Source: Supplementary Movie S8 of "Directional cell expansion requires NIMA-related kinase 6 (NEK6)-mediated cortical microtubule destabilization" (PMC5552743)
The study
The authors examine how NEK6, a NIMA-related kinase, acts in directional cell growth in Arabidopsis thaliana. They use mutants, overexpression, biochemistry and live imaging of cortical microtubules, the microtubules lying under the plasma membrane.

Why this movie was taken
It is part of the live imaging of NEK6 together with microtubules, here in epidermal cells of the basal hypocotyl, near the root-hypocotyl junction. The 4-day-old seedlings express NEK6-GFP and the microtubule marker mCherry-TUB6; no treatment is mentioned. In the paper's matching figures GFP (NEK6) is shown in magenta and mCherry (microtubules) in green; this movie appears to use the same colours, though its legend does not say so. Single panel, spinning-disk confocal, one image every 3 s, 100 frames, printed clock 0 to 297 s. Scale bar 3 µm.

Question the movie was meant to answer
Where is NEK6 relative to the microtubules in this region, and how do the NEK6 signal and the microtubules behave over time?

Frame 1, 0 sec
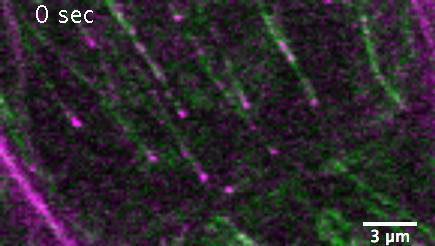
These are epidermal cells of the basal hypocotyl, where cortical microtubules lie just beneath the plasma membrane and help guide cellulose deposition, and so the direction of growth. In plant cells generally, such microtubules grow and shrink mainly at their plus ends, while minus ends lose subunits slowly or stay anchored. NEK6 is known from other work to phosphorylate β-tubulin and promote cortical microtubule depolymerization (PMC13714603), so the movie can ask whether the kinase marks particular microtubules or ends, and whether those ends then grow, pause or shrink.

Two neighbouring cells probably share the field: faint mCherry-TUB6 lines both sides of a narrow unlabelled gap that runs obliquely across it, as expected where two cell cortices meet at a wall. The larger cell holds a sparse array of roughly parallel microtubules, many of which end at or short of this border; the cell beyond it, seen in the close-up, has its own, differently angled microtubules with little NEK6. NEK6-GFP is concentrated in discrete puncta, several of them at or near the visible tip of a microtubule, and many of these tips face the border. One punctum lies on the border itself. Weaker NEK6 patches sit along some shafts, and a few puncta have no clear filament beside them, perhaps because it is too faint. The strong GFP-channel bands at the flanks probably follow side walls and may include autofluorescence. One frame cannot reveal end polarity or whether a tip is growing or shrinking.

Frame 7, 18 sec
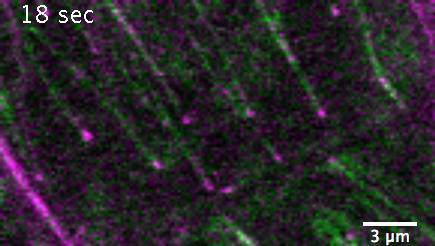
NEK6 is travelling with the ends of microtubules that are slowly growing. Over 18 s most puncta advance steadily the same way along the array, by about 0.4 to 1 µm (roughly 1.3 to 3.3 µm/min). The cell border and at least one other NEK6 spot stay put, so this is not the whole cell drifting. Where mCherry-TUB6 is clear enough, as on the long microtubule toward the far flank, the filament lengthens while its NEK6 spot stays at the leading tip. That fits polymerization at plus ends, and the shared direction suggests these microtubules have the same polarity. For puncta with faint or invisible filaments, transport along an existing microtubule remains possible.

NEK6 at a tip therefore does not bring immediate shrinkage here: none of the clearly followed tips retreats. Given its known depolymerizing activity, NEK6 may act later or depend on other conditions, but that is a guess. The stationary spot near the converging tips could mark a paused end or a NEK6 cluster not riding a growing tip.

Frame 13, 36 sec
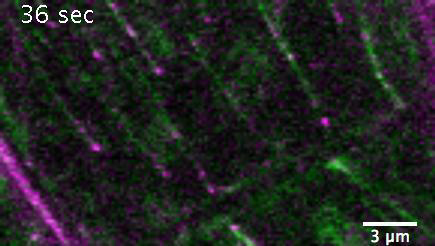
Some NEK6-bearing microtubules have now switched from slow growth to rapid shrinkage, with NEK6 probably staying at the shortening end. In the central part of the array, one NEK6 punctum runs back about 3 µm between 18 and 27 s (roughly 20 µm/min), and the mCherry-TUB6 filament beyond it is lost. It then holds its position through 36 s, near where a NEK6 patch already sat on the shaft, so the end has paused, perhaps by meeting that patch. A neighbouring punctum retreats nearly 6 µm over the full 18 s at a similar rate, although its filament is too faint to confirm shortening. Such speeds fit catastrophe, the sudden loss of a stabilizing cap; reverse motor transport is possible for the fainter case.

Several other tips keep advancing at about 1 to 3 µm/min with NEK6 attached, so NEK6 is not confined to one phase. The earlier suggestion that shrinkage could follow tip loading gains support, but timing alone does not show that NEK6 triggers it.

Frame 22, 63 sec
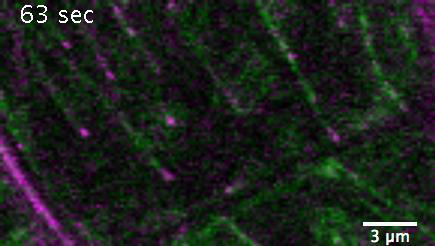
NEK6-bearing microtubule ends keep switching from growth to shrinkage one by one, and the kinase stays on through the switch. The clearest case lies near the flank border: a NEK6-tipped microtubule grows about 0.5 µm up to 54 s (about 2 µm/min), then its punctum retreats, covering about 1 µm in the last 3 s. A central punctum, which had come within about 1 µm of the border with the neighbouring cell, retreats about 4 µm from 42 to 63 s (roughly 12 µm/min), leaving little mCherry-TUB6 signal beyond it. A third, between these two, turns at 57 s and falls back about 0.8 µm by 63 s (near 8 µm/min). All three fit catastrophe, with NEK6 either tracking the shrinking end or rebinding there.

The central end catches up with a second NEK6 patch near 60 s, and afterwards only one punctum remains. That patch had itself been advancing until about 45 s and then slipped back, so it is probably another microtubule's end, and the two puncta may have merged. This encounter therefore does not test the earlier idea that a fixed patch pauses shrinkage.

Two other tips still advance at 2 to 3 µm/min with NEK6 attached. NEK6 presence therefore does not by itself set the phase; its local amount or activity might.

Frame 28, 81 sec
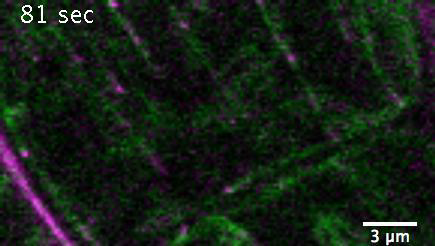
NEK6-tipped microtubules are still switching individually, and one end now appears to be rescued. Near the flank border, the end that had just begun retreating keeps going for about 5 µm over 18 s. It slows from about 20 to 12 µm/min, while the faint mCherry-TUB6 filament it leaves behind disappears. This fits continued depolymerization with NEK6 on the shrinking end; the punctum is dim at 81 s, when the whole frame is fainter.

Closer to the centre, the end that turned at 57 s moves back about another 1 µm by 72 s, then advances about 0.5 µm again. That suggests a brief shrinkage followed by regrowth with NEK6 still attached, so shrinkage of a NEK6-bearing end need not run on.

The tip of the long microtubule toward the far flank has meanwhile stopped. It holds within 0.1 µm from 63 s on, exactly where the cell's cortex meets the border with its neighbour, so the edge itself probably halts its growth, and its NEK6 begins to dim. The spot on the same border also stays put and could be an anchored NEK6 cluster. Other NEK6 tips away from the border advance at 2 to 3 µm/min. Ends sharing the same cytoplasm in different phases argue for control at each end, with the cell edge as one local influence.

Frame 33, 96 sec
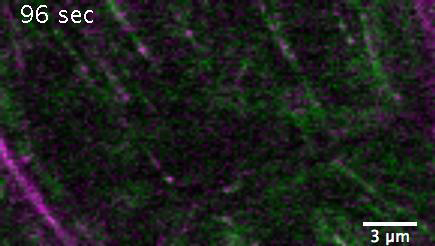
Most NEK6-bearing ends in the array are now in steady growth, and the long shrinkage near the flank border comes to a stop. That retreating punctum covers its last 1.2 µm by 87 s, slowing as it goes, holds at about 90 s, and by 96 s has edged forward again by roughly 0.2 to 0.4 µm. The step is small, but it suggests rescue after a loss of nearly 8 µm, with NEK6 still on the end as a faint punctum.

Four or five other puncta advance together by 0.5 to 0.7 µm in 15 s (about 2 to 3 µm/min), the earlier growth speed, and none that was clearly growing switches to rapid shrinkage. For at least two of them, faint mCherry-TUB6 signal extends ahead, so these may be ends growing alongside another microtubule, or NEK6 moving along one.

The curved microtubule near the far flank keeps NEK6 at its tip while paused until 90 s, close to the border with the neighbouring cell. Its later setback of about 0.3 µm is too small to call shrinkage. The long microtubule's tip also stays stopped at that border. NEK6 therefore also accompanies pausing.

The NEK6 spot on the border stays fixed although the tubulin lining beside it fades, probably through focus. This favours an anchored NEK6 cluster, but does not prove it.

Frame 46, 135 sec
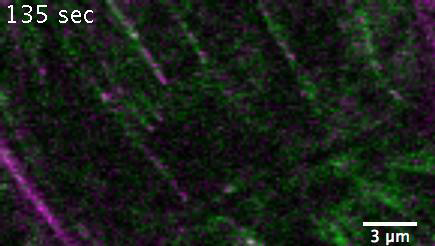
Growth continues at most NEK6-bearing ends, but toward the far flank one of them undergoes catastrophe near the end of the interval. Its punctum advances to about 126 s, then falls back about 1.5 µm by 135 s (roughly 10 µm/min) as the mCherry-TUB6 filament under it weakens.

The five tips followed from 96 s move another 1.2 to 2.3 µm in 39 s, each at its own pace. On the brightest one, the mCherry-TUB6 filament lengthens behind its tip, which supports polymerization over motor transport. By 135 s, its NEK6 signal runs along the shaft near the tip as well, perhaps because some kinase stays on new lattice. The most advanced central tip stops at about 126 s roughly 1 µm short of the border with the neighbouring cell, so arrival near a cell edge may again be what halts it.

Beside the flank border, the end that stopped shrinking near 90 s is growing back: its faint punctum moves forward about 1.6 µm in all (about 2.5 µm/min on average) with filament signal following. This confirms rescue of a NEK6-bearing end.

NEK6 also holds still elsewhere: one spot stays on a shaft while microtubule signal extends beyond it, the curved microtubule's tip remains paused, and the spot on the cell border does not move. NEK6-poor microtubules appear in the neighbouring cell, by growth or focus change.

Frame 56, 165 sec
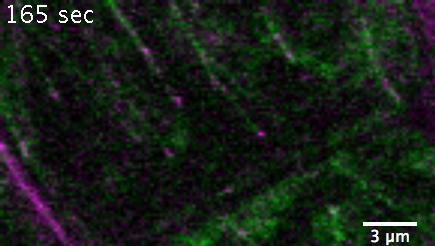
Catastrophe has returned to several microtubules, with and without bright NEK6 at the shrinking end. The most advanced NEK6-bearing end in the central part of the array, which had been paused near the cell border, retreats nearly 4 µm by 159 s, slowing from about 14 to 7 µm/min. The faint mCherry-TUB6 filament that it leaves behind is gone, so this fits depolymerization with NEK6 on the shrinking end. A second central punctum stalls at 144 to 150 s, drops back about 1 µm by 153 s and vanishes as its filament fades, probably also by shrinkage.

The long microtubule toward the far flank shortens too, by roughly 4 µm between about 138 and 162 s (near 10 µm/min), but no bright NEK6 punctum follows its end. The loss stops where the stationary NEK6 spot sits on the shaft. NEK6 at an end is therefore not visibly required for shrinkage, and the spot may mark a stable stretch of lattice where shrinkage halts; one case cannot show that NEK6 halts it.

Four other NEK6 tips advance about 1.5 µm at about 3 µm/min, one passing the retreating punctum, again pointing to control at each end. A new punctum appears by 150 s and creeps forward about 0.4 µm (1.5 µm/min), with faint filament behind it by 165 s, so it is probably a slowly growing end. The border spot and the curved microtubule's tip remain fixed.

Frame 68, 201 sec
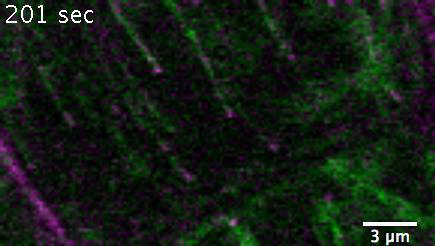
Steady growth again dominates the array, with one clear catastrophe. Five NEK6 puncta advance 1 to 2 µm over 36 s (about 1.6 to 3.3 µm/min). Behind several of them, including the one nearest the flank border, the mCherry-TUB6 filament reaches farther along the path, so NEK6 is most likely riding polymerizing plus ends.

The exception is a track carrying two NEK6 puncta. The leading one advances about 1 µm until 186 to 189 s, then dims as it retreats: it is back about 0.8 µm by 192 to 195 s and nearly 2 µm by 198 s, and by 201 s it is gone along with the roughly 3 µm of faint filament behind it. That is about 14 µm/min, the speed of the earlier catastrophes. The track now ends at the trailing punctum, which kept growing. Two bundled microtubules of unequal length, of which only the longer depolymerized, would explain this; the trailing end's NEK6 or the bundle itself could instead have stopped the shrinkage there.

Toward the far flank, the shaft spot stays fixed and now marks the end of the shortened long microtubule, which does not regrow. The curved microtubule's tip is also essentially fixed, so NEK6 again accompanies growth, pausing and shrinkage.

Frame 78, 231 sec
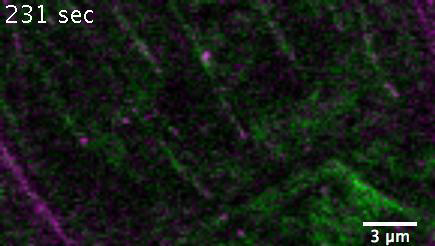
Growth and pausing now coexist with one brief shrinkage that is rescued. A slow central tip drops back about 1.2 µm between 198 and 207 s (about 10 µm/min), holds for a few seconds, then advances about 1 µm again by 228 s, keeping its NEK6 punctum. A NEK6-bearing end can thus reverse and recover within half a minute.

Three other tips, one near the flank border and two in the central array, advance steadily, the first two tracked by about 1.5 µm in 30 s (roughly 3 µm/min). The most advanced central one dims as its mCherry-TUB6 filament lengthens toward the border with the neighbouring cell, so polymerization can continue with little detectable kinase at the tip; overall GFP bleaching adds to the dimming. Another punctum, clear from 222 s, moves the same way at a similar speed.

A strongly labelled neighbouring microtubule holds its end in place throughout, with only weak NEK6, and the curved microtubule's tip stays paused too. The punctum that appeared near 150 s creeps about 0.8 µm (1.6 µm/min) and is dim at 231 s.

NEK6 is especially bright at 231 s on a shaft nearly 5 µm behind a growing tip. Weaker signal was already there at 207 s, so this is probably local clustering or a second microtubule's end within a bundle. The NEK6-poor microtubules in the neighbouring cell only sharpen and blur, probably through focus, which is not evidence of remodelling.

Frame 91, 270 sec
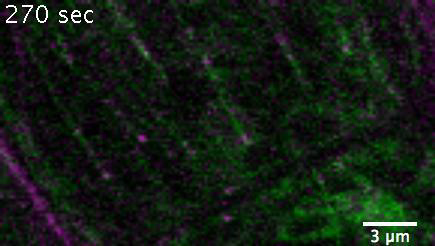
Growth continues at most NEK6-bearing ends while one central tip undergoes catastrophe and a shortened microtubule grows again. The slowly creeping central punctum, by now within about 1 µm of the border with the neighbouring cell, holds still until about 243 s, then retreats about 3 µm by 270 s, fastest near 10 µm/min. It passes the neighbouring NEK6 tip without merging and fades as it goes. That neighbouring tip falls back about 0.8 µm between 249 and 261 s and then regains about 0.5 µm, a short reversal at the end of its bright mCherry-TUB6 filament. A long, NEK6-poor filament that had reached the border also disappears between about 252 and 261 s, by shrinkage or focus change.

The tip nearest the flank border meanwhile advances 2.3 µm (about 3.6 µm/min), its punctum brightening again, and the next punctum goes at about 2 µm/min. Two further NEK6 puncta become trackable around 258 s and advance the same way. Toward the far flank, the microtubule that had shortened to the stationary shaft spot regrows from it: NEK6 brightens there near 243 s, then a dimmer tip advances about 1.2 µm (3 µm/min). Regrowth thus starts where the earlier shrinkage had halted, consistent with a stable or rescue-prone site.

The bright central shaft spot dims in place, favouring transient clustering. The curved tip remains paused, and the neighbouring cell's microtubules again mainly change focus.

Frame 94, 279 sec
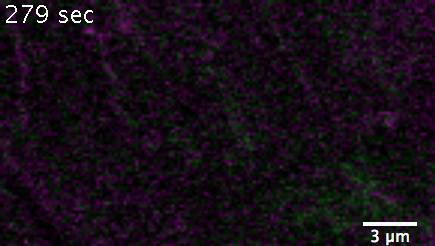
The NEK6-bearing ends show no resolved catastrophe up to 276 s, and the near-complete loss of signal at 279 s is almost certainly a focus change, not collapse of the array. Even the fastest shrinkage seen so far, about 20 µm/min, would remove only about 1 µm of microtubule in 3 s, whereas mCherry-TUB6 filaments many micrometres long, nearly all NEK6 puncta and the stable border band fade together.

Before that, the bright NEK6 punctum in the central array creeps forward about 0.2 µm and its neighbour about 0.35 µm in 6 s, which fits the earlier growth speeds, though the steps are near the limit of measurement. The tip nearest the flank border and the end of the bright central filament barely move. Farther across, a filament reaches roughly 0.5 µm farther and shows a distinct NEK6 spot at its tip by 276 s, consistent with growth and local NEK6 enrichment, though focus could contribute. Later behaviour of these ends cannot be judged at 279 s.

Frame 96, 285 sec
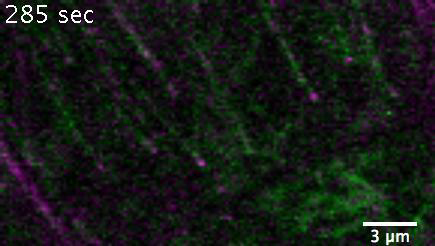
The cortical array survived the signal loss intact, and NEK6 still sits at microtubule tips. By 285 s, mCherry-TUB6 filaments, NEK6 puncta and the border band all return together, after being nearly undetectable at 279 and 282 s. Rebuilding the roughly 5 µm of filament now visible behind the brightest NEK6 tip within 3 s would need about 100 µm/min, far above the 2 to 4 µm/min growth measured earlier. This supports the focus explanation and rules out collapse followed by regrowth.

The cells return to the same position, so ends can be compared across the gap. The brightest NEK6 tip and one central tip each lie about 0.5 µm farther on than at 276 s, which fits uninterrupted growth at 3 to 4 µm/min. The tip nearest the flank border lies about 0.7 µm farther back, so it has probably switched to shrinkage unseen. A brief reversal in other ends could still have been missed.

The diffuse mCherry-TUB6 patch near the far flank belongs to the neighbouring cell and stayed faintly visible throughout, so it probably extends deeper than the flat cortical array, perhaps as cytoplasmic tubulin or out-of-plane microtubules. Its brightening need not mean new polymer.

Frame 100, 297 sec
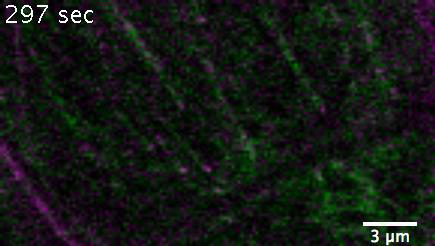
After the focus gap, the array goes back to its earlier mix: most traceable NEK6-bearing ends grow, while one near the flank border probably shrinks. Two central tips each advance about 0.9 µm in 12 s (4 to 5 µm/min, slightly above earlier rates), and another about 0.5 µm (2 to 3 µm/min). On the track with the brightest NEK6 tip at 285 s, mCherry-TUB6 filament now extends beyond that old tip position while the punctum dims. As before, growth does not require much NEK6.

Near the border, a faint NEK6 spot drops back about 0.6 µm by 288 s, pauses, then may retreat further as filament signal shortens. That fits slow or interrupted depolymerization, though faint, shifting focus leaves it uncertain. The NEK6-marked short segment by the diffuse patch stays put.

Across the movie, NEK6 accompanies growing, paused and probably shrinking ends. Known depolymerizing activity could favour the switch to shrinkage, but these images alone cannot show that it does.

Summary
Cortical microtubules in a basal hypocotyl cell remodel end by end, with NEK6 in puncta that mark many ends and some shafts. The array is sparse and roughly parallel and runs toward a border with a neighbouring cell. Most mobile puncta advance toward that border at about 1 to 4 µm/min, one of them for over 200 s and 10 µm. Where the filament lengthens behind them, this is plus-end growth; where filament lies only ahead, a slowly shrinking minus end would look the same. Between 18 and 87 s several puncta run backward at about 10 to 20 µm/min, some losing filament, which fits catastrophe. Further catastrophes begin near 126, 138, 189 and 243 s beside advancing neighbours. Several NEK6-bearing ends are rescued, most clearly one near the flank border that shrinks nearly 8 µm, turns at about 90 s and grows back. One long microtubule shortens between about 138 and 162 s without bright NEK6 at its end. The signal loss at 279 to 282 s is a focus change. NEK6 puncta dim by about half overall, as does the stationary border band, so this is mainly bleaching. NEK6 is known to phosphorylate β-tubulin and promote depolymerization (PMC13714603); these images cannot show its activity.

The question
The movie answers the question in part. NEK6 lies mainly in puncta on or near microtubules, often at visible ends, with weaker shaft patches. Its mobile puncta alternate between slow advance and rapid retreat; 18 to 36 s and 57 to 87 s show retreat best, and 90 to 125 s show advance. Filament loss supports NEK6 following shrinking plus ends, and lengthening filaments support its presence on growing ones. In another movie of the same study (S7), marked growing ends carry no obvious NEK6, so NEK6 on growing ends is not universal. Other spots stay fixed. Faint mCherry-TUB6, focus drift and overlapping filaments leave many puncta unassigned, including possible minus ends. The movie does not show whether NEK6 causes shrinkage.

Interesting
First, NEK6 accompanies lengthening ends and its amount there varies without stopping growth: the tip near the flank border dims from about 180 to 245 s and brightens again by 270 s while advancing throughout. A destabilizing kinase may therefore be loaded before it acts, or need activation. Confidence is moderate; dual-colour kymographs with an EB1 marker, comparing active and kinase-dead NEK6, would test this.

Second, microtubule ends often stop or turn back close to the border with the neighbouring cell (near 39, 63, 126 and 243 s), and one NEK6 spot stays on that border from 0 to 270 s. In other Arabidopsis tissues, sharp cell edges provoke catastrophe unless CLASP is present (PMC3212562), so the edge may set some of these switches. Other catastrophes happen several µm away from it. Confidence is moderate; CLASP or γ-tubulin markers with NEK6 would test whether the border spot is an edge complex.

Third, a long microtubule shrinks back to a stationary NEK6 shaft spot by about 162 s, waits there about 80 s and regrows from it after 243 s. The spot could mark a stable or rescue-prone site, or simply the end of a bundled neighbour. Confidence is low from one case; mapping where shrinkage stops relative to NEK6 spots, in wild type and kinase-dead lines, would test it.

